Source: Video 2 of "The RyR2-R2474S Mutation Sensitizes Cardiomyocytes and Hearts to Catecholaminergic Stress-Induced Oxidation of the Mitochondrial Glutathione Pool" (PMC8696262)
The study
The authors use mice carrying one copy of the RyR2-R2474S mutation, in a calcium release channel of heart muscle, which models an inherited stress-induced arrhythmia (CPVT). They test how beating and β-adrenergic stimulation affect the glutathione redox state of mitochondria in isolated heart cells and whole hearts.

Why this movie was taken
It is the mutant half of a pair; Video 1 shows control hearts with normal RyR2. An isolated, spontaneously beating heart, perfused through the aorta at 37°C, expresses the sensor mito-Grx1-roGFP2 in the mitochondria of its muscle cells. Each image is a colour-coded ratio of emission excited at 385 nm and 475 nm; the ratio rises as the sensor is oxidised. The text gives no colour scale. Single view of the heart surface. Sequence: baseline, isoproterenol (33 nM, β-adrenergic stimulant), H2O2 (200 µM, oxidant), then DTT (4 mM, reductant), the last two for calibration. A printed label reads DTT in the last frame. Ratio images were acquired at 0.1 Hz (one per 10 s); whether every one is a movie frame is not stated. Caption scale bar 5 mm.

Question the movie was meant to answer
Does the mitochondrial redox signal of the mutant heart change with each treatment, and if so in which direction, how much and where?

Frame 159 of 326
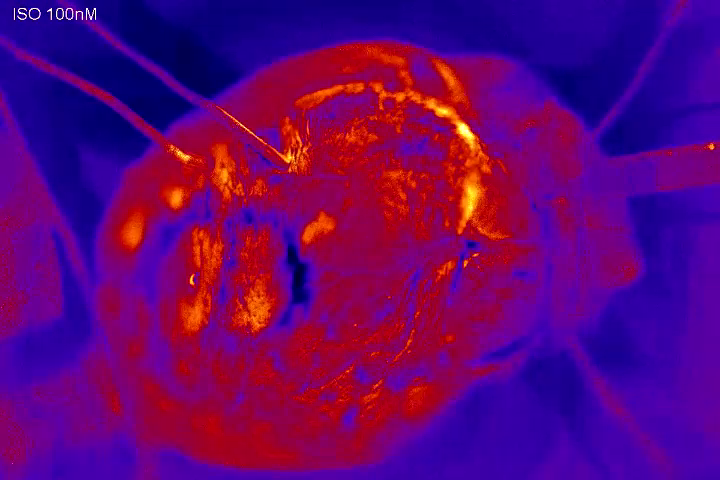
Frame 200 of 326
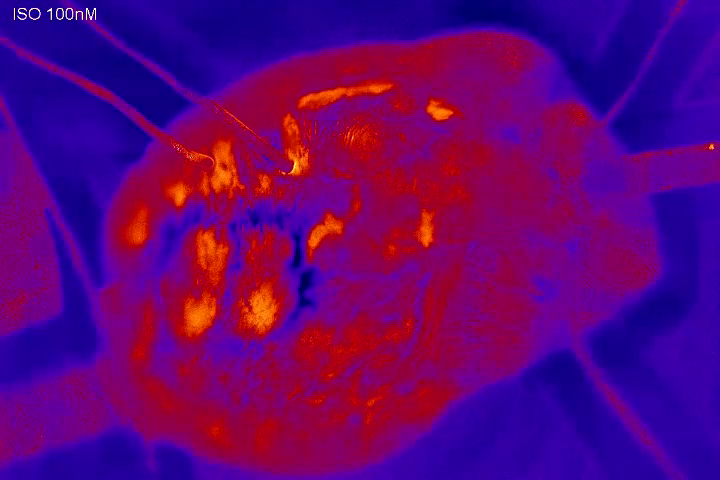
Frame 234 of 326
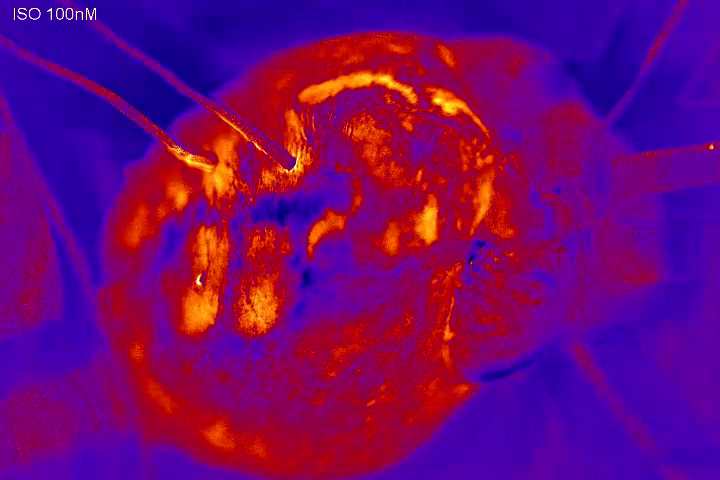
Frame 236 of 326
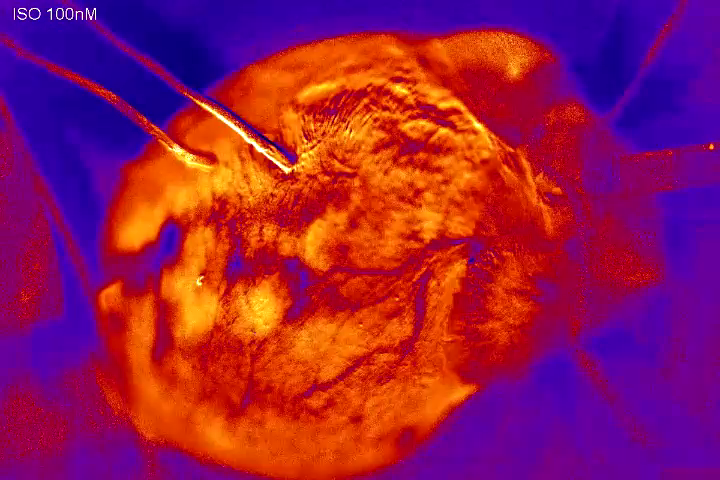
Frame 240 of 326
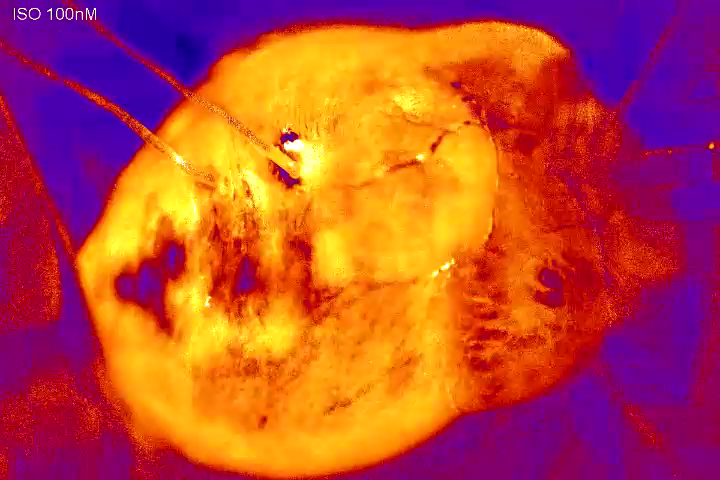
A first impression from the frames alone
After the wires move, the new contact sites also become high, while the old contact patches stay high. Seen: two patches brighten at the original wire tips from about frame 64. They move with the tissue at 126-130 and remain after the wires leave. The muscle under the new tips then has high spots that become more distinct from 149 to 214. Repetition at a second site, with persistence at the first, favours a local, poorly reversible effect of contact over pre-existing spots. Inference: pressure, local ischaemia or electrical injury oxidises mitochondria or changes their signal. Some tissue near the new site was already bright at 130-140, so the second induction is suggestive only. If this is real, part of the regional pattern is made by the preparation and could contaminate a heart-wide average.

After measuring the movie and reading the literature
Bright patches persist where wires touched the heart
In one beating mouse heart, bright patches of sensor signal arose at both wire tips and stayed after the wires were moved, but only one of the two new wire positions became unusually bright, and that area was partly bright beforehand.

Limits first. There are no raw channels, inert contacts or wire-free hearts, and the tissue under the new tips could not be followed through frames 139-143. Cause is therefore untested.

Two wires rest on this beating heart. For about 68 frames the muscle around their tips is ordinary or dim, although one tip shows a small bright spot. Then both surroundings climb: by frame 75 they exceed 90% of the wall, and from 80 to 111 they exceed at least 97%. A dark rim forms around them. When the wires lift at 126-127, the patches remain and move with the tissue, so glint or shadow is not enough. They are still high at 226-234, at 162-163 against a wall median of 94. That is 2 of 2 old tips, in one heart. The left patch joins an older bright spot.

The repetition is weaker: 1 of 2 new tips. The left surroundings become the brightest on the wall, but already ranked 0.71-0.96 in frames 130-142. The right stays between 0.63 and 0.84 after the move, although a smaller box, perhaps with wire glint, did rise. An oval and a streak were bright before the wires arrived. Spots without wires also grew, one from 104 to 166. Against my own reading, none of those spots matched the left contact in the wider ring test.

My judgement, about 55%, is a real imprint at the old contacts plus unrelated patchiness that supplied some brightness at the new site. The old patches grew just after the isoproterenol label at frame 70, and the figure places pacing just before the drug. Drug, current and time in contact cannot be separated. Poor flow received no support from DTT wash-in. NADH light at 385 nm remains possible (inference). The other heart has bright tissue at both tips, but from the start, and an equally bright spot elsewhere.

Figure 9B pictures the patches; the passages read do not discuss them, and the authors average the whole anterior surface. How much this shifts the average was not measured. Nearby opened work covers NADH imaging and mechanical stimulation, not wire imprints in roGFP maps.

One incidental point needs checking. Figure 9B is labelled normal, yet its pictures match this movie, captioned mutant; Figure 9A and Video 1 show the reverse. This is a visual match, and which labels are wrong is unknown.

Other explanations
A. Contact induces the change at both sites (first reader), about 25%. For: 3 of 4 tip positions become extreme outliers; persistence. Against: new right tip does not (0.63-0.84); new left area was already high (0.71-0.96) around arrival; tissue not trackable.
B. All patches are spontaneous and wires merely lie nearby, about 15%. For: no-wire spots in both movies; wires present 60-70 frames without patches; left patch joins an older spot. Against: both old tips moved from ordinary or low rank to 0.97-1.00.
C. Glint, shadow or motion mismatch explains the main patches, about 5%. For: bright wire edges, tip glint and beat crescents exist. Against: old patches persist with wires gone and travel with tissue.
D. Local low oxygen raising NADH emission instead of sensor oxidation: a mechanism compatible with the main account or A/B, untested.

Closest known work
Nearest opened: PMC8696262 (source, passages and Figure 9): same heart and patches pictured, not discussed. Left as new: only the description and timing of the patches at the wires.
PMC5374639 (opened passages): epicardial NADH imaging in perfused hearts, global ischaemia used for full reduction; no roGFP or wire-contact test in those passages. It cites Barlow and Chance 1976 and Kay 2008 on regional NADH; neither read.
PMC5400084 (opened passages): repeated mechanical stimulation of rabbit epicardium, reversible loss of capture and no creatine kinase rise; no redox imaging reported there. It weighs mildly against obligatory injury from light contact.
PMC6460052 (abstract only): Grx1-roGFP2 in engineered human heart muscle.
PMC3920244, PMC4506772, PMC3031856: tried, not in the open collection. Searches cover titles and abstracts only and found no roGFP wire imprint.

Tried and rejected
Standard colour maps did not fit; an empirical path was used. Backward tracking of new-contact tissue failed at 139-143. DTT wash-in gave no positive link; timing was only about one frame late at the old patches. First fixed-box traces at the old tips were misplaced and showed values falling to 62-91; replaced by tip-centred rings. The new-site ring test weakened the two-contact claim (right tip) and also weakened my claim that no-wire spots equal both contacts (left tip). One no-wire trace jump at 160-167 is a motion-edge artefact. Ring ranks use fixed tip positions while the heart beats.

